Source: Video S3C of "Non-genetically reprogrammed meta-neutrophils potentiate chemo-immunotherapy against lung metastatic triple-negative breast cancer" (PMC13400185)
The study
The authors treat isolated neutrophils with interferon gamma ("ultra-NEs"), in some cases also load them with the albumin-bound paclitaxel drug Abraxane ("meta-NEs"), and test them as a cell therapy for breast cancer that has spread to the lung in mice.

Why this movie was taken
It is part of a test of how infused cells behave in living vessels near a tumour-like signal. Medium conditioned by 4T1 mouse breast cancer cells was injected under the abdominal skin of a healthy female BALB/c mouse. After 4 h, ultra-NEs without drug, labelled with the dye DiD (red), were injected intravenously. About 2 h later the anaesthetised mouse was imaged in the subcutaneous veins at the abdominal injection site (two-photon in the main text, confocal in the methods). Companion movies show mice without conditioned medium, or cells carrying green FITC-Abraxane. Single panel; the purple and grey signals are not explained. Frame interval and scale are not given.

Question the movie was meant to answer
How do the infused cells move and distribute in and around local veins when tumour-conditioned medium has been injected nearby?

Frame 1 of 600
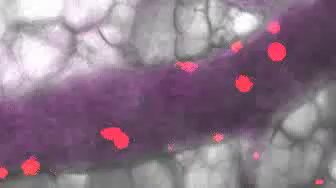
The system is a subcutaneous vein running through what is probably abdominal fat, as the large, tightly packed polygonal cells flanking it look like adipocytes. The broad band between them is presumably the blood-filled lumen, although its signal is unexplained. Infused ultra-NEs carry DiD, a lipophilic membrane dye that reports where labelled material is but not whether a cell is activated or even intact.

In inflamed venules generally, endothelial selectins capture neutrophils and let them roll; chemokines then activate their integrins, which bind ICAM-1 so the cells arrest, crawl and sometimes cross the wall. 4T1-conditioned medium may supply such cues, directly or by stimulating the local endothelium and stroma, and the movie asks whether infused cells linger here or wash past.

About 2 h after infusion, labelled cells are already in this vein. Several lie along both margins, one flattened against the wall as an adherent cell might be, while others appear within the lumen, two of them round and one elongated body that may be two touching cells. Those over the lumen could be flowing or attached to the wall above or below the focal plane. Small spots among the adipocytes could be cells in capillaries, extravasated cells or DiD-bearing debris. One frame cannot separate arrest from transit.

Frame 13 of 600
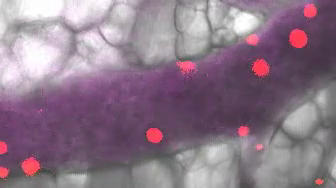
Most ultra-NEs in this vein are probably rolling, held back by the wall rather than carried freely by blood. Along both margins and over the lumen, cells advance the same way along the vein, each by only about one and a half to three cell diameters over 12 frames. Other labelled bodies appear mid-lumen and are gone within a frame or two, as free-flowing cells or fragments would be. The earlier elongated body was probably a slow cell overlapped by such a passer-by, since one round cell remains and creeps onward, while in the very next frame a single body of similar size lies some 13 cell diameters downstream and then vanishes. Rolling explains the speed gap best: selectin bonds form and break as blood pushes the cell. Cells over the lumen are therefore likely touching the wall above or below focus.

A second group stays put, including the cell flattened on the wall, as expected if integrins have arrested them. Another cell enters slowly from upstream. A small spot in what may be a side branch drifts toward the vein, so it is probably intravascular. No cell is seen crossing the wall.

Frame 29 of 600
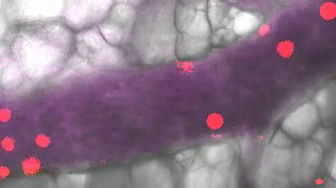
Rolling now has stronger support: the ultra-NEs change pace individually, as expected when each cell depends on its own forming and breaking adhesive bonds. The cell near the lower wall covers nearly four cell diameters but slows around frames 18 to 24, while a cell over the lumen and another entering upstream speed up. A change in blood flow alone should shift them together. On the upper wall, one cell nearly pauses from frames 18 to 26, then edges forward.

Attachment is also reversible or patchy. A slow cell beside the side branch disappears between frames 16 and 17, so it probably let go into the blood, though it may have left the focal plane. One cell has left downstream, another is about to follow, and two more enter upstream, so the rolling group turns over. The flattened cell and the pair at the upstream lower wall remain arrested, with no visible crossing.

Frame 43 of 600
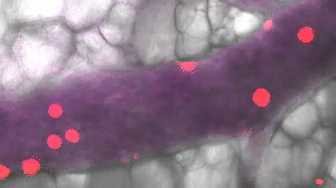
The rolling ultra-NEs show what looks like bond loss and recapture. One cell in the upstream trio creeps until frame 36, skips about one and a half cell diameters by frame 38, then slows again, while its two neighbours keep close to their earlier pace. A skip like this fits a cell whose adhesive tethers failed together before new ones formed. The cell near the lower wall and a fainter one beside it also quicken around then, close to the side branch, so a brief rise in flow or inflow from the branch may have added force. Since the neighbours scarcely respond, local adhesion still seems to set each cell's speed.

The flattened cell on the upper wall and the pair at the upstream lower wall hold position against the same flow, supporting firm arrest, probably through integrins. Their outlines fluctuate without net travel, so there is no sign of crawling or crossing. One rolling cell leaves downstream.

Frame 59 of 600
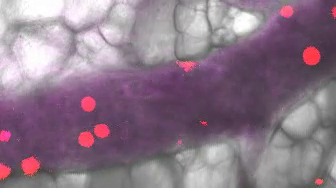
The ultra-NEs in the upstream trio keep rolling, and each covers about two cell diameters. They speed up after frame 48, just when the large cell near the lower wall downstream slows; it quickens again after frame 54. These opposite changes argue against a flow pulse and favour local adhesion as the brake. The cell beyond the side of the upper wall creeps, jumps between frames 51 and 54, then creeps again, another sign of tether loss and recapture.

Two of the trio draw together until they almost touch or overlap around frames 48 to 54, then separate slightly, so they show no lasting aggregation and probably hold the wall independently.

A faint small body travels along the lower wall and could be an out-of-focus rolling cell or a fragment. A newly entering cell also carries the unexplained second signal, so its identity is less certain. The flattened cell and lower pair stay arrested, with no visible crossing.

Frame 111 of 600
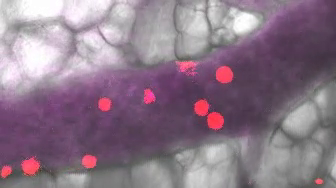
Local adhesion still sets the pace of the rolling ultra-NEs. Each cell in the trio covers about seven to nine cell diameters, at first nearly in step. After frame 76 the one nearest the upper wall and the one nearest the lower wall speed up, while the middle cell slows. The lower-wall cell catches it, touches it by frame 94 and passes along its side, and the two remain almost joined. So the earlier sign that they hold the wall independently is weaker: neutrophils can bind one another through L-selectin and PSGL-1 [PMC5437312], though chance proximity would look the same.

The cell carrying the unexplained second signal rolls at a similar pace, and its uneven outline leaves its state uncertain.

At the upstream lower wall, a newcomer probably creeps in along the margin: the label at the site of the smaller arrested body roughly doubles between frames 56 and 85. The newcomer then slides over the larger arrested cell at frames 90 to 97 and rolls clear by 98, leaving the smaller body where it was. Neither arrested cell is dislodged by the contact, and neither captures the passing cell. The larger cell and the flattened one remain arrested, with no visible crossing.

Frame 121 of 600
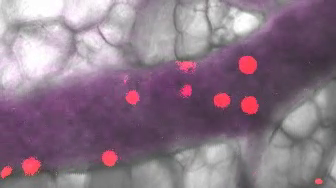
The contact between the two ultra-NEs that had nearly joined proves temporary, so lasting cell-to-cell adhesion now looks less likely than a chance meeting on the wall. The lower cell advances about two cell diameters while its neighbour manages little more than one, opening a clear gap by frame 116. A brief L-selectin–PSGL-1 bond that broke under shear remains possible.

Both cells lurch forward after frame 119, whereas the large cell nearer the upper wall slows. The roller on the lower wall also slows after about frame 116, so a vein-wide flow change again explains the pacing poorly. The cell carrying the unexplained second signal keeps pace with the fastest rollers, so its irregular outline does not prevent rolling.

A faint body drifts up the side branch toward the vein, which fits intravascular material, possibly a fragment. The flattened cell and the upstream lower pair stay arrested, without visible crossing.

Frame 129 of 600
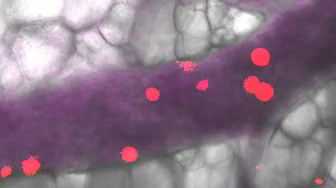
The two ultra-NEs that had separated meet again, this time because the trailing one catches up with its neighbour. Through frame 124 they roll at similar speeds; then the trailing cell speeds up while the leader slows, and their outlines meet by frame 128 and overlap by 129. Since each has now been the faster cell in turn, speed looks less like a fixed property of a cell than a result of which bonds it currently holds and the patch of endothelium beneath it. Renewed contact leaves brief L-selectin–PSGL-1 binding possible, but crowding on one stretch of wall explains it equally well.

The large cell nearer the upper wall covers less than one diameter. The cell carrying the unexplained second signal now moves at about half the catching cell's speed, so it no longer keeps pace with the fastest rollers.

The small body in the side branch nearly stalls after frame 124. The flattened cell and upstream lower pair remain arrested, with no visible crossing.

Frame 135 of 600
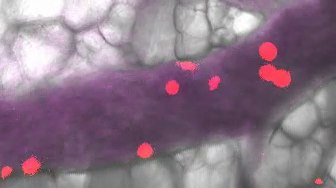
The touching ultra-NEs stay in contact over this stretch but remain mobile against each other, so any bond between them must be weak or quickly exchanged. The trailing cell closes in until frame 132, then slows while the leader pulls ahead, and the line joining their centres swings toward the flow direction. Brief L-selectin–PSGL-1 binding could allow this, but so could two cells rolling independently, partly overlapped in depth. Each covers just over one diameter, while the large neighbour nearer the upper wall manages about half, so adhesion still appears to set pace cell by cell.

The cell carrying the unexplained second signal nearly stops after frame 133, as its long axis turns across the flow. It may be pivoting on a remaining tether, though deformation would look similar. The next cell upstream keeps moving and narrows the gap.

The faint side-branch body drifts toward the vein again, so its stall was temporary. The flattened cell and upstream lower pair remain arrested, without visible crossing.

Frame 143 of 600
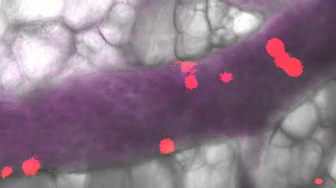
Three ultra-NEs now form a touching row across the vein, probably because differently braked rollers are crowding one stretch of wall. The middle cell, formerly the trailing partner, reaches the large cell by the upper wall around frame 138. Between frames 140 and 142 the middle cell jumps about half a diameter, while its leader moves about a third and the large cell less still, so the middle cell slips into line between its neighbours. A lurch by one member fits loss of a wall tether better than a shared push, although weak coupling through L-selectin–PSGL-1 remains possible. The large cell covers about half a diameter overall, against about one for each of the other two, so contact has not equalised their speeds.

The cell carrying the unexplained second signal resumes after frame 136 and becomes rounder, so its stop was temporary, as a released tether would allow. The roller behind it gains further and reaches the edge of the flattened cell by frame 143; contact in depth is unproven. The lower-wall roller advances steadily. The flattened cell and upstream lower pair stay arrested, without visible crossing.

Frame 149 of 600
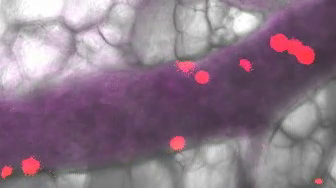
The three touching ultra-NEs move as a row that swings around its slowest member. The large cell by the upper wall creeps about a third of a diameter, while the other two advance close to one, so the far end leads and the row turns more nearly along the vein. Weak coupling through L-selectin–PSGL-1 could keep them touching, but a strong link should have dragged the large cell forward or held its neighbours back. Adhesion to the endothelium therefore probably still dominates.

The cell carrying the unexplained second signal is now the fastest tracked roller, covering nearly two of its own diameters as its outline keeps changing. It reopens its lead over the roller behind. That roller slips clear of the flattened cell at a steady pace, so their apparent contact neither captured it nor freed the arrested cell; they may simply have overlapped in depth.

The lower-wall roller advances just under one diameter. The flattened cell and upstream lower pair remain arrested, without visible crossing.

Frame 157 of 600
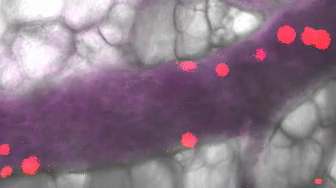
The row of three touching ultra-NEs breaks at its most strongly braked member, so adhesion to the endothelium outweighs any bond to its neighbour. The large cell by the upper wall advances about 0.6 of a diameter and nearly stalls from frames 154 to 156, just as the middle cell pulls ahead and opens a gap. A broken L-selectin–PSGL-1 tether or simple parting would look the same. The middle cell and its leader each cover a little over one diameter; they spread slightly, then overlap again, so their contact lasts without looking rigid.

The cell carrying the unexplained second signal is no longer fastest: the roller behind gains on it slightly. A new cell creeps in upstream along the lower wall from frame 152, replenishing the rolling group. In what may be a second vessel beyond the adipocytes, a labelled body appears only at frame 150, consistent with rapid passage. The flattened cell and upstream lower pair remain arrested, without visible crossing.

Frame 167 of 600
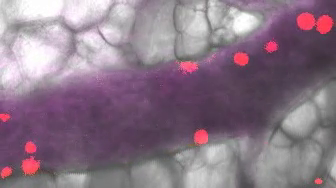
The touching ultra-NEs swap partners, which again suggests that contacts arise when rollers bunch up rather than from stable aggregation. The middle cell almost stalls between frames 159 and 162 while its leader edges on; the long-lived pair parts by frame 165 and the leader leaves downstream. The large cell by the upper wall, formerly the brake, advances a little over one diameter and comes up against the stalled cell by frames 162 to 164. It has therefore probably reached a phase of weaker adhesion, while the middle cell's bonds held longer.

The newcomer upstream covers over two diameters, quickening after frame 160. By frame 167 it draws level with the larger arrested cell without being captured, so the same stretch of vein holds one cell firmly and lets another roll. A further labelled cell enters behind it after frame 164. The roller behind the cell with the second signal keeps gaining.

The flattened cell's label looks more ragged around frames 160 to 165, but it does not travel; neither it nor the lower pair visibly crosses.

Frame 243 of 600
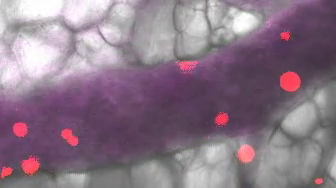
The side branch now looks like a tributary that feeds both blood and ultra-NEs into the vein. A labelled cell appears in it by frame 205 and moves toward the junction, quickening but covering only about two diameters by frame 243, so its wall probably brakes it too.

The lower-wall roller slows at the branch mouth through frame 205, then veers obliquely across the vein. Inflow from the branch probably redirects it. Its modest speed suggests it still rolls on the wall above or below focus rather than being swept off. Its larger, rounder profile could mean a better-focused section or spreading seen face-on.

The faster upstream newcomer passes close to the flattened cell around frame 218 without being captured, while its companion rolls more slowly. The former crowd leaves downstream and new cells replace it; two of these bunch together as the leader slows after frame 230. The flattened cell and upstream lower pair remain arrested, without visible crossing.

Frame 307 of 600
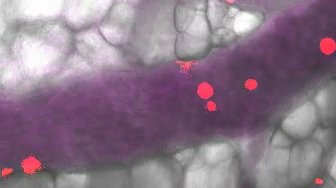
The tributary delivers its ultra-NE into the vein, and the cell keeps rolling rather than being swept away. It crosses the junction between frames 254 and 264, turns with the main flow and travels about one and a half diameters per 10 frames, about twice its pace in the branch. Adhesion, probably through selectins, therefore brakes cells arriving by either route.

The two small bunched cells separate, meet again and swap lead by about frame 286, then end several diameters apart, so their contact was temporary. The larger roller behind them quickens after frame 286 and catches the trailing one by frame 307.

No new roller enters upstream, leaving that stretch empty apart from the arrested lower pair; supply is intermittent. Beyond the adipocytes, a labelled body stays put from about frame 288, so the possible second vessel may also retain cells. The flattened cell looks thinner and ragged at frame 307, perhaps from a slight focus shift; no crossing is visible.

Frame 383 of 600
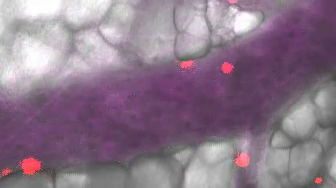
The passing cohort of ultra-NEs clears while the arrested cells stay, so this stretch of vein retains only a few of the cells that touch it. The larger roller and the two smaller ones leave downstream by about frame 372, leaving one roller in the main vein at frame 383.

The smaller member of the bunched pair first bolts ahead, then slows until its follower almost touches it at frame 332. They part, then form one elongated outline at frame 358, consistent with another temporary contact.

The remaining roller enters by frame 310 and travels roughly 20 of its diameters by frame 383. It keeps its pace while the larger cell slows by about a third around frames 327 to 340; it then speeds up by nearly half from about frame 348, when the larger cell scarcely changes. That again favours local adhesion over vein-wide flow. It passes the flattened cell without being captured.

The tributary supplies another ultra-NE, in view by frame 361 and creeping toward the vein. The body in the possible second vessel still holds position, strengthening the case for retention there. The smaller arrested body at the upstream lower wall loses over half its visible label by about frame 325 without moving; the tissue changes focus over the same frames, so this probably reflects depth rather than detachment. Its larger neighbour and the flattened cell hold, without visible crossing.

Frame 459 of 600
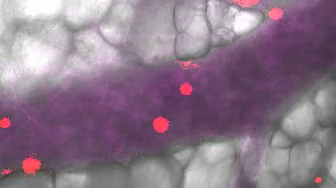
The tributary's ultra-NE probably keeps rolling as it enters the vein, like the earlier one, but slips out of focus. It creeps to the mouth by frame 421; its label then thins to scattered specks that round the downstream lip of the junction at an ordinary rolling pace until about frame 438. A sudden release would have removed it at once. The branch also carries free-flowing material: an elongated labelled body lies in it at frame 432, and a similar one is well down the main vein a frame later.

Supply from upstream resumes. A larger roller enters by frame 400, passing the arrested lower cell without being captured, and a smaller one follows by 418. The smaller draws level by 434, keeps pace, then pulls ahead, while a third enters by 452. Unequal adhesive braking still fits.

In the possible second vessel, a cell appears by frame 419, creeps around the adipocyte tip to the vein's upper margin and stalls after 446, so the two vessels may join there. The retained label nearby broadens over the same period, perhaps because another cell arrived or more of it came into view. The flattened cell and lower pair show no visible crossing.

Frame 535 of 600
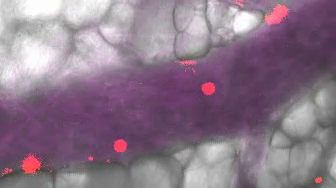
Rolling ultra-NEs now release into, and are captured from, the bloodstream in view. The smaller leading roller lets go after frame 473: a matching cell lies about five diameters downstream in the next frame and is then gone, while the larger roller beside it hardly changes pace. Another small cell arrives from upstream in long steps from frame 495, slows abruptly to a roll in mid-vein from 500 to 506, then bolts downstream and is gone after 508. Gaining and losing a few wall bonds would explain both; cell identity across the leaps is inferred from size and path.

The second vessel appears to feed ultra-NEs into the main vein, and two have gathered where they meet. Most of the broadened label there creeps around the adipocyte tip, reaches the stalled cell by about frame 497 and merges with its outline by 510. A fainter remnant stays behind, so the broadening was probably a newly arrived cell. Disturbed flow at the junction may favour retention; L-selectin–PSGL-1 binding or overlap in depth is also possible.

A newcomer overlaps the arrested lower cell at frame 510, then rolls clear, while the third roller passes the flattened cell. Neither is captured. Both arrested cells persist, without visible crossing.

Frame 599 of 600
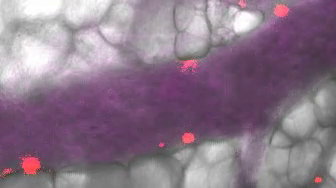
The ultra-NEs gathered where the two vessels meet do not form a stable cluster. The merged outline shrinks after frame 570, and by 581 a single round cell holds almost the same place. A smaller body then creeps away just downstream at rolling speed until about 588; if it is the released partner, retention at this junction is reversible and the cell kept some grip on the wall.

The roller in mid-vein keeps a fairly steady pace until it exits after frame 588. The one near the lower wall probably lets go after frame 538 and is recaptured: in the next two frames a similar body lies about seven, then fifteen, diameters farther along, and from 542 to 548 it rolls slowly to the exit. Small spots on the lower wall resolve by frame 567 into a rolling cell, probably entering focus rather than assembling from debris. A small body trails it and drops behind after frame 588, perhaps a shed membrane fragment.

The flattened cell and upstream lower cell persist to the end. The movie therefore shows mostly rolling, few arrests and no visible crossing; this movie alone cannot attribute the adhesion to conditioned medium.

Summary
The subcutaneous vein catches infused ultra-NEs but holds few. Most advance by about a tenth to a third of a cell diameter per frame, while free-flowing labelled bodies cross roughly 9 to 18 diameters per frame (pairs at frames 271–272, 367–368, 558–559). This gap of about fiftyfold or more puts the slow cells far below free-flow speed, so they are probably rolling on wall contacts above, below or beside the focal plane. In inflamed venules generally, selectins support rolling and activated integrins support arrest; neither was labelled here.

Neighbouring cells change speed independently (frames 13–59), favouring local adhesion over vein-wide flow as the brake. Three rollers touch by frame 143, then part and swap partners by 167, so contacts are temporary. A side branch delivers a cell that keeps rolling after the junction (254–307); another fades from focus there while still creeping (421–438). A second vessel supplies cells that pause and partly disperse where it meets the vein (419–588). Late on, cells probably release (473–474), are caught and released again (495–508), or release and are recaptured (538–548).

Rollers leave downstream and are replaced intermittently: about eleven enter from upstream by frame 230, about five afterwards. Free-flowing bodies become more frequent late in the movie. Weaker adhesion, changed flow or a focus shift between about frames 300 and 345 could contribute. One flattened cell on the upper wall and a larger cell on the upstream lower wall hold position throughout; a smaller body beside the latter loses most of its visible label after frame 300, with the focus shift.

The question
The movie answers this partly. Infused cells mostly travel along the vein by probable rolling (frames 13–59, 111, 143, 307), with varied speeds and brief contacts. A few stay arrested from frame 1 to 599, and tributaries feed in more. No cell visibly crosses the wall or crawls from an arrest site; small spots outside the main vein could be intracapillary, extravasated or debris. Labelled cells do not accumulate: visible label late in the movie is roughly half to two-thirds of that at the start, though the focus shift may account for some of this.

Two companion movies, inferred from their order and drug signal to lack conditioned medium, show labelled bodies only passing through in single frames; none rolls or arrests. The drug-loaded companion presumed to have conditioned medium shows rolling and arrest, as here. This supports conditioned medium promoting wall adhesion. Surgical trauma alone can mobilise P-selectin [PMC5437312], but the companions presumably shared the same preparation. The comparison remains one vein per movie, with calibre and flow unmatched. Directed migration toward the medium is not shown, and no true speed can be given without time and length scales.

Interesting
1. The same wall regions hold one cell while others pass (frames 90–98, 167, 218, 408–510). Arrested cells may differ in integrin activation, or occupy tiny adhesive patches. Selectivity is clear; its cause is uncertain. Image integrin-activation reporters with endothelial ICAM-1 and selectins, then block each.

2. Some ultra-NEs alternate between flowing and rolling within a few frames (473–474, 495–508, 538–548). A few short-lived selectin bonds would suffice, but identity across each leap is inferred from size and path, so confidence is moderate. Image faster, with cells in several distinct labels, and test whether P- or E-selectin blockade shortens the rolling episodes.

3. Cells pause where the second vessel joins the vein, and one apparently leaves at rolling speed (570–588). Disturbed flow may favour reversible retention. Confidence is moderate, because few cells and one junction were seen. Map flow with tracer beads and count dwell times across many junctions, with and without conditioned medium.

4. A small labelled body beyond the adipocytes near the side branch stays in almost the same place from frame 1 to 599. It could be a cell plugging a capillary, an extravasated cell or DiD-bearing debris. Persistence is certain, identity is not. Image depth stacks with a vessel-wall label, a viability dye and a genetically encoded cytoplasmic reporter in the infused cells.

